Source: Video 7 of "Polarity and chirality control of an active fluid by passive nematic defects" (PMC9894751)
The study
The authors build a cell-free system from purified proteins. Kinesin motors, attached to a fluid supported lipid bilayer, propel short stabilised microtubules through a thin layer of short actin filaments that is not motor-driven. The actin packs into a nematic, in which neighbouring filaments share a local orientation, except at point defects where no orientation is defined. The authors ask how this layer affects microtubule motion.

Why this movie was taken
It is a close-up of microtubules around a defect of charge +1/2, a comet-like arrangement of the actin. Single merged panel, by total internal reflection fluorescence microscopy: actin (Alexa Fluor 488 phalloidin) is grey, microtubules (Alexa 647) are cyan. The bilayer itself is not shown. There is no genotype or drug treatment. The clock is in minutes, from 0 to 5; the methods give one image every 5 s, which fits the 64 frames. Scale bar 5 µm. The microtubule density for this clip is not stated.

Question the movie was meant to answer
How do gliding microtubules move in the neighbourhood of a +1/2 defect, and what paths and directions do they take?

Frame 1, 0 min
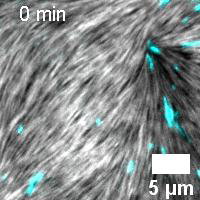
This is a two-filament system rebuilt from purified proteins. Kinesins anchored in a fluid bilayer step toward microtubule plus ends, so each microtubule should glide with its minus end leading. Because lipid anchors can slip, each motor transmits less thrust than it would on rigid glass. The actin has no motors of its own, but its packed filaments can resist sideways motion and offer easier travel along their shared axis. A nematic axis has no arrow, so it allows gliding either way. The movie asks whether the geometry of a +1/2 defect biases that choice.

The actin is already well ordered. Its filaments converge on a core, arch across the head side and fan out radially on the opposite, tail side. Most elongated microtubules already lie along the local actin, suggesting that they have been steered before filming. Two short ones sit at the core, and a longer streak, probably several overlapping microtubules, lies in the fan; only a few occupy the denser actin beyond the head. Actin is dimmer in part of the fan, perhaps because passing microtubules displace it, though it may simply have packed thinly there. Microtubule polarity is unlabelled, so a still cannot show which ones are heading toward the core.

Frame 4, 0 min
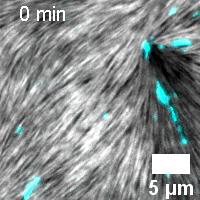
Kinesin is driving microtubules along the actin both toward and away from the core, but the largest group in the fan is inbound. The long streak advances tip-first by about 2 µm in 15 s while smaller microtubules close in behind it, lengthening the stream; another group approaches along the opposite edge of the fan. Some of the followers appear to cover several times that distance, so the streak may be slowed by mutual obstruction or by the tightening actin ahead of it.

The converging filaments probably act as a funnel. The two core microtubules merge into one compact cluster shifted slightly toward the head, where actin lies across their path. One microtubule apparently escapes along the actin flanking the head, though its identity is uncertain at 5 s sampling. Others glide outward along the local axis, confirming that alignment does not dictate direction.

Actin grows dimmer just behind the core, consistent with inbound microtubules pushing filaments aside; local actin drift could also contribute.

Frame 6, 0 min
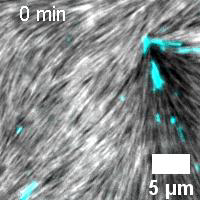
Kinesin is now feeding microtubules into the core from both sides of the fan, and they arrive faster than the core lets them leave. Along one edge, an inbound group reaches the core within 5 s and joins the cluster there, with another group close behind. From the other side, the streak's tip gains almost 3 µm in 10 s, roughly double its earlier speed. This argues against the tightening actin having slowed it progressively. Its thin trailing line shortens as the rear thickens, probably because followers catch up and pack alongside.

The core cluster, by contrast, creeps less than 1 µm toward the head. Microtubules emerging from the fan meet actin bent across their path there, so the cluster is probably pushing against a sideways barrier while newcomers add thrust; crowding could slow it too.

Away from the core, one small microtubule follows the local actin toward the fan at about 0.3 µm/s, while a larger one edges outward. Actin stays sparse between the two streams, consistent with displacement.

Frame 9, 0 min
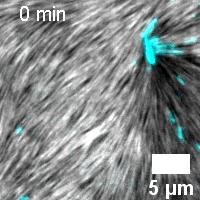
The jam at the core is starting to drain sideways, with kinesin driving the cluster's leading microtubules along the actin bordering the head rather than through it. Over 15 s the leading tip advances about 2.4 µm along one flank, while the bend behind it stays almost fixed against the head-side actin. This supports the barrier idea: thrust continues, but the actin redirects it. Individual microtubules may be bending there, or differently oriented ones may overlap; the merged signal cannot separate these.

Inflow still exceeds outflow. The large streak joins the cluster within 10 s, then its rear keeps closing in, and the other side's stream packs alongside. Since minus ends lead, these arrivals probably share an inward polarity, so the fan gathers similarly directed microtubules.

A small microtubule on the opposite flank approaches in steps, pausing about 5 s, perhaps from actin obstruction or motor slip. Far from the core, a larger one still glides outward, so travel remains bidirectional there.

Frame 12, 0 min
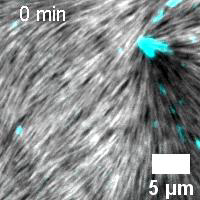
The jam has released its first sizeable batch. Kinesin carries the leading microtubules out along the actin bordering the head until their rear breaks free of the cluster, and the escaping streak then separates into two pieces. It therefore held at least two microtubules in line, the front one faster. Its tip covers about 0.9 µm in the first 5 s and 2 µm in the next, suggesting that contact with the jam had been restraining it.

The microtubules left behind pack into a wedge as the inbound rear closes in. Its apex pushes roughly 1 µm into the head-side actin, so this barrier yields slowly rather than being fixed. The fan still supplies the core, but now mostly with small microtubules: one joins within 10 s and another advances inward behind it.

A microtubule far out on the opposite flank stays in place throughout, perhaps held by too few motors, by entanglement or by sticking to the surface. Small microtubules beside the core cannot be traced reliably.

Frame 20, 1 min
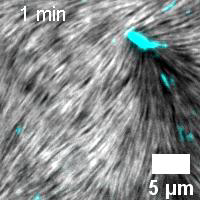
The microtubules jammed at the core now act as one pushing body, driving into the actin that steers them. The forked cluster closes into a compact wedge, probably as the two inward-moving streams zip together, and its apex moves about 1.8 µm into the head-side actin over roughly 40 s. The fan behind it has not followed: the point on which its filaments converge stays within about 0.3 µm. The wedge is therefore probably indenting the arched actin ahead of it before the defect as a whole is displaced, although the true core is hidden under the microtubules.

At about 0.05 µm/s, the wedge moves far more slowly than its supply: an inbound streak crosses about 10 µm of fan in 25 s. Inflow therefore continues, while the earlier sideways release stalls, with no second large batch leaving. The rear piece of the escaped streak seems to creep only about 2 µm.

On the opposite flank, one small microtubule glides outward and another later approaches along similar actin, possibly the same one, though kinesin-driven reversal is unlikely. This actin still permits both directions.

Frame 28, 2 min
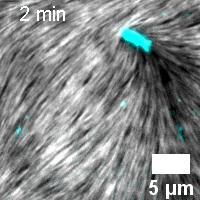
The defect core is now a moving trap: microtubules enter and stay, with no clear release. Two more inbound microtubules join the cluster, the second crossing about 5 µm of fan in 10 s. The protruding tail draws in, leaving a blunt bundle about 4.5 µm long, probably because kinesin thrust packs its members side by side.

The bundle's apex gains only about 1 µm in 40 s, roughly half its previous rate, although recruits keep arriving, so the head-side actin still resists. The fan's convergence point now starts to follow, shifting headward by roughly 1 µm, so the sustained push is probably displacing the defect itself. Actin just ahead of the bundle brightens and fades from frame to frame without a lasting rise, so lasting compression there is not shown; a sparse wake persists along the supply route.

From the outer flank, a small microtubule travels about 17 µm inward at roughly 0.4 µm/s, its path curving with the actin toward the fan; this is direct evidence of steering. Two others, one on that flank and one in the fan, hardly move, perhaps lacking engaged motors. The rear escaped piece finally leaves the field, so it was slowed rather than permanently stalled.

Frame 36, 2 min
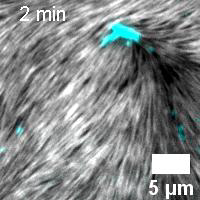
The trap at the core begins to leak again. Kinesin drives some of the jammed microtubules out along a flank of the head, and over about 15 s an arm grows from the bundle's leading end, its tip advancing roughly 2 µm along the local actin. No free microtubule is seen arriving from that side, so turned bundle members are the likelier source. The arm stays attached, so this is redirection, not yet release.

The whole bundle moves about 1.6 µm headward in 40 s, somewhat faster than before, and the fan's convergence point moves with it. Actin ahead of the apex shows no steady change in brightness as the arm turns, so the frames do not show whether the arm relieves the push there.

Supply continues. The steered microtubule creeps, surges at up to 0.5 µm/s, then slows near the core and reaches the bundle's underside. Uneven motor engagement or actin obstruction could explain this. Another closes in along the sparse wake. Two microtubules, one far out on the flank and one in the fan, remain nearly stationary.

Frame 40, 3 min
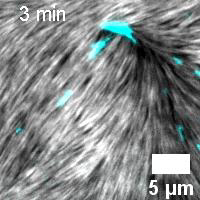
The trap at the core now releases a second batch. Kinesin pulls the attached arm free within 5 s, and it glides away along the flanking actin. Nearly all the visible supply to the jam had come in through the fan, so the defect has probably turned these microtubules onto a new outward path rather than returning them along their supply route; which arrivals they were cannot be told inside the jam.

The escaping streak then stretches and splits. Its front piece speeds up from about 0.5 to 0.65 µm/s, while the rear piece gains under 1 µm in the last 5 s, perhaps because it is still touching jammed neighbours or being fed by them.

The remaining bundle's leading end advances almost 2 µm over 20 s and bends along the head-side actin, so redirection continues. A dark gap between bundle and exit stream suggests local actin displacement.

The small microtubule near the core is no longer separate and has probably joined. Two more enter from the fan's edge, the first slowing after a fast approach. A microtubule stalled in the fan apparently resumes inward gliding, so stalling can be temporary.

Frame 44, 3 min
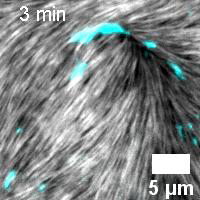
The jam itself is now turning out of the core. Kinesin drives the bundle's leading end about 4.5 µm along the head-side actin and down the same flank used before, speeding up from roughly 0.15 to 0.35 µm/s. The rear follows by under 2 µm, so the bundle stretches into an arc, probably as its microtubules slide past one another. Its apex stops advancing headward: thrust now goes into turning rather than pushing the barrier.

The dark gap beside the exit stream partly refills with actin, suggesting that displacement there is reversible. The released front piece covers about 13 µm, then slows; the rear piece manages under 4 µm and now travels free of the bundle, so contact alone cannot explain its slowness.

Two inbound microtubules near the core, including the one that resumed gliding, while another glides inward along the exit flank. That flank therefore still permits both directions.

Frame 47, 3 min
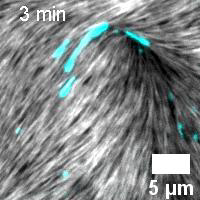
The core has nearly emptied its jammed bundle and is being reloaded. Kinesin drives the bundle's rear out of the core, from about 0.6 µm in the first 5 s to over 1 µm in each later step, while its leading tip slows from about 1.9 to 1 µm per step. The tip may be meeting obstruction as it nears the slow rear piece of the last batch. An outer group separates from the front and glides in parallel down the same flank, confirming that the jam held several microtubules.

Replacements arrive along the sparse actin at the fan's opposite edge. Two inbound microtubules merge into one streak, whose tip moves about 3 µm in 10 s, almost to where the bundle's rear had been. Another covers nearly 5 µm behind them. So the trap delays microtubules rather than holding them permanently. Repeated exit by one flank probably reflects this one-sided approach, which makes that turn easier.

On the exit flank, the front piece leaves the field while a small microtubule glides the other way.

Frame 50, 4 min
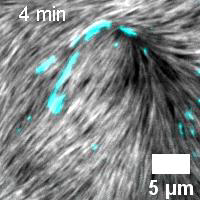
The core now passes microtubules on almost without delay, so a defect need not hold what enters it. The microtubules now passing are shorter and less tightly bundled than the earlier jam, which probably lets them turn more easily. Crowding need not be the whole reason for the earlier trap: in a companion clip from this study, an apparently lone 4 µm microtubule takes several minutes to cross another +1/2 core. The inbound streak splits in two, and kinesin drives its front part about 4 µm in 10 s around the head, close behind the departing bundle and down the same flank. Its rear part reaches the core, while a smaller microtubule closes in at 0.4–0.6 µm/s. Another small one slips off the core along an inner lane beside the fan.

Farther along, the bundle's tip moves steadily at about 0.35 µm/s and draws alongside the slow rear piece, which manages roughly 0.15 µm/s. This weakens my suggestion that this piece was obstructing the bundle: microtubules with different speeds can overtake side by side. The bundle's rear clears the followers, though a short fragment between them could belong to either.

Another small microtubule glides inward between exit flank and fan, against the outgoing traffic, so actin orientation still permits both directions.

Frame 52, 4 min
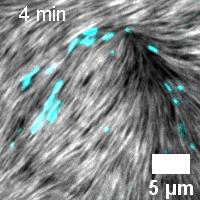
The core now works as a relay, turning each arrival onto the exit flank instead of storing it. Kinesin carries the last follower about 2.7 µm off the core and around the head within 10 s; a small microtubule reaches the vacated spot, and another closes in along the sparse actin at about 0.7 µm/s. These arrivals are short and come one at a time, so either their length or the lack of a queue could explain why they turn more easily than the earlier bundle did.

Congestion has moved downstream: the microtubules ahead first bunch on the flank, then spread into a fork, while the follower nearly reaches them. The short fragment beyond pulls away, so it glides independently of both groups.

Farther out, the bundle's tip overtakes the slow piece by roughly 2.5 µm in an adjacent lane. Because the slow piece still lags without blocking it, fewer engaged motors or local actin drag are likelier causes.

One small microtubule glides outward on the flank while another moves inward through the fan at about 0.3 µm/s, so local alignment still does not set direction.

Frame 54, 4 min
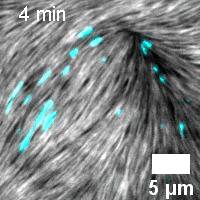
The downstream crowd on the exit flank is dispersing because its microtubules glide at different speeds. Two members leave the fork at about 0.5 µm/s, a third lags, and the piece closest to the head-side actin hardly moves. All lie along the local actin, so motor engagement or drag probably sets their speeds. The last follower slows to about 0.2 µm/s behind them; the small microtubule from the core also passes around the head, then cannot be told apart from its neighbours.

Farther out, the outer group stretches into a thin line, probably as overlapping microtubules slide into tandem.

At the core, the relay has a gap and the next queue forms. The leading inbound microtubule slows just short of the convergence point, and another, crossing the sparse actin at 0.5–0.6 µm/s, catches up with it. Two more follow. Even a lone arrival is briefly delayed here, so crowding probably amplifies a hindrance that the converging actin already creates. The almost unloaded core shows no further net headward shift. It had already settled when the jammed bundle began turning sideways, before the core emptied, consistent with headward thrust, not the mere presence of microtubules, having displaced it.

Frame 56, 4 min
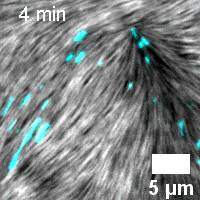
The core is reloading, and its briefly held lead microtubule has now been driven into it. It covers about 2.2 µm in 5 s, then only about 0.5 µm once inside. Its neighbour stays just short of the core and is joined by a follower; another closes in at 0.3–0.4 µm/s. Slowing therefore recurs where actin converges, before a large jam exists, supporting an intrinsic hindrance amplified by queueing. Two more approach through the fan at 0.3–0.45 µm/s, while the larger microtubule there barely moves.

On the exit flank, the head-side piece resumes gliding, so its stall was temporary. One neighbour slows almost to a stop and another catches up alongside, while farther ones keep 0.4–0.5 µm/s. This again points to local motor engagement or drag.

The outer line splits and its front piece leaves, confirming tandem microtubules. The bundle draws away from the slow piece in a parallel lane, about 0.28 against 0.18 µm/s. No second lasting headward displacement of the core is clear yet.

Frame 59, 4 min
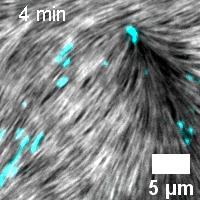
The core is forming its second jam, so the easy relay flow was a lull. Kinesin first packs the two leading microtubules together within 5 s; two more then cross the fan at roughly 0.2–0.5 µm/s and join, leaving one hooked cluster. Its leading end creeps less than 1 µm toward the flank used before, while its rear still points down the fan, so the actin is probably turning thrust sideways again. Any headward push is too small to separate from frame-to-frame variation. More small microtubules glide in, two passing close to the nearly stationary one in the fan, so its stall is local.

On the exit flank, one microtubule covers about 4 µm and leaves a neighbour that gains under 1 µm; the resumed head-side piece stretches and draws level with that slow one. Farther out, a small microtubule at about 0.35 µm/s catches the bundle's rear, which moves at roughly 0.2 µm/s. Outgoing traffic thus re-bunches because speeds differ, even where the actin is well aligned.

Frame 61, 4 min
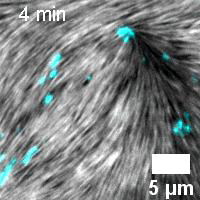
The second jam is starting to drain by the same exit, so the core again turns microtubules toward one flank. Kinesin thrust carries the cluster's leading end about 0.3 µm in 5 s and then almost 1 µm in the next 5 s along the head-side actin. Its rear now forks back toward the fan, perhaps with microtubules entering from different angles. No piece has broken free, and its headward limit barely shifts. This smaller cluster is therefore turning before any clear push into the barrier, unlike the first.

Supply continues: one microtubule approaches along the sparse edge at 0.5, then 0.35 µm/s, while a fainter one in the fan nearly stops short of the core.

On the exit flank, the head-side piece separates in two, its front moving at about 0.35 µm/s. The nearly stopped neighbour resumes at roughly 0.23 µm/s, so its stall was temporary. Another small microtubule glides outward in a lane nearer the fan, speeding up from 0.2 to 0.35 µm/s, so outgoing traffic is not confined to one track.

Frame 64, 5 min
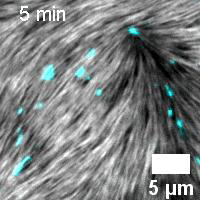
The second jam breaks up within 10 s, and its microtubules leave by two lanes. Kinesin drives a streak along the usual flank, where it splits in two, the front piece reaching about 0.65 µm/s. Another microtubule apparently peels off the cluster's rear and glides at about 0.6 µm/s along the exit-side edge of the fan. The rear fork I took for entering microtubules was therefore probably a departing one, and the defect does not impose a single exit. The faint fan microtubule that glided inward and stopped short of the core now moves outward along a similar path at about 0.25 µm/s. Kinesin cannot simply run backward, so this short microtubule may have swivelled end for end, or a second one has taken its place.

This smaller jam clears with no obvious headward push, so a smaller load of microtubules is held more briefly; fewer members or a shorter, less tightly packed bundle could each explain that. A remnant at the core merges with an inbound microtubule that slows from 0.5 to about 0.3 µm/s, so the converging actin still hinders entry. A loose queue follows through the fan.

On the flank, two slow microtubules bunch side by side while neighbours glide on. The core thus repeatedly collects, delays and redirects microtubules.

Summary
Bilayer-anchored kinesins drive microtubules with their minus ends presumably leading, while the passive actin nematic steers them by resisting sideways motion. At 0 min, microtubules glide both ways along the actin, but a large group converges through the tail fan onto the +1/2 core. Actin bends across its path there, so the microtubules jam faster than they leave. A first batch escapes along one flank of the head during minute 0. The remaining bundle takes in recruits and pushes headward. The fan's convergence point at first holds still, then follows by about 2–3 µm between roughly 2 and 3 min. During minutes 2–3 the jam leaks and then turns out along the opposite flank, stretching into an arc, and the core stops advancing. In minute 4 small arrivals first pass with little delay; a second, smaller jam then forms and clears near 5 min with no obvious headward push. Outgoing microtubules spread or bunch because their speeds differ. Converging actin probably hinders passage; crowding, bundling or microtubule length may prolong it.

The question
Most microtubules entering the core glide inward through the tail fan, slow or stop where the actin converges, then turn onto paths bordering the head. None is clearly seen to push straight through the head, although an apparently lone, 4 µm microtubule does so over several minutes at another +1/2 defect in a companion clip. The early frames show inflow and the first exit; the 3 min frame shows the turning arc; the 4 min frame shows the outgoing stream on the flank and the next queue. Others glide the opposite way on the fan and flanks, so local alignment alone does not fix direction. The movie answers clearly for paths, but only partly for direction bias: it shows one defect for 5 min, with unlabelled polarity and ambiguous identities inside jams.

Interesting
First, the core moves headward only after the jam has pushed for over a minute, stops when the jam turns sideways, and has not clearly sprung back when nearly empty. Microtubule thrust may remodel the actin. Nearly stationary microtubules argue against stage drift, but spontaneous defect motion remains possible, and the bundle hides the core itself. Confidence is moderate; stopping kinesin with AMP-PNP, or varying microtubule density, while tracking defects would test it.

Second, the first batch leaves by one flank and later large batches by the other. Approach side, altered actin or an intrinsic turning bias could choose the exit. The switch is clear, its cause uncertain; scoring entry and exit sides at many defects, with polarity-marked microtubules, would separate these.

Third, how long the core holds microtubules varies from seconds for small arrivals to minutes for the large bundle. Crowding could do this, but the lone microtubule held for minutes in the companion clip shows that it is not required, so length and stiffness may matter. The difference is clear, its cause uncertain; measuring dwell time against microtubule length, one at a time and in groups, would separate them.

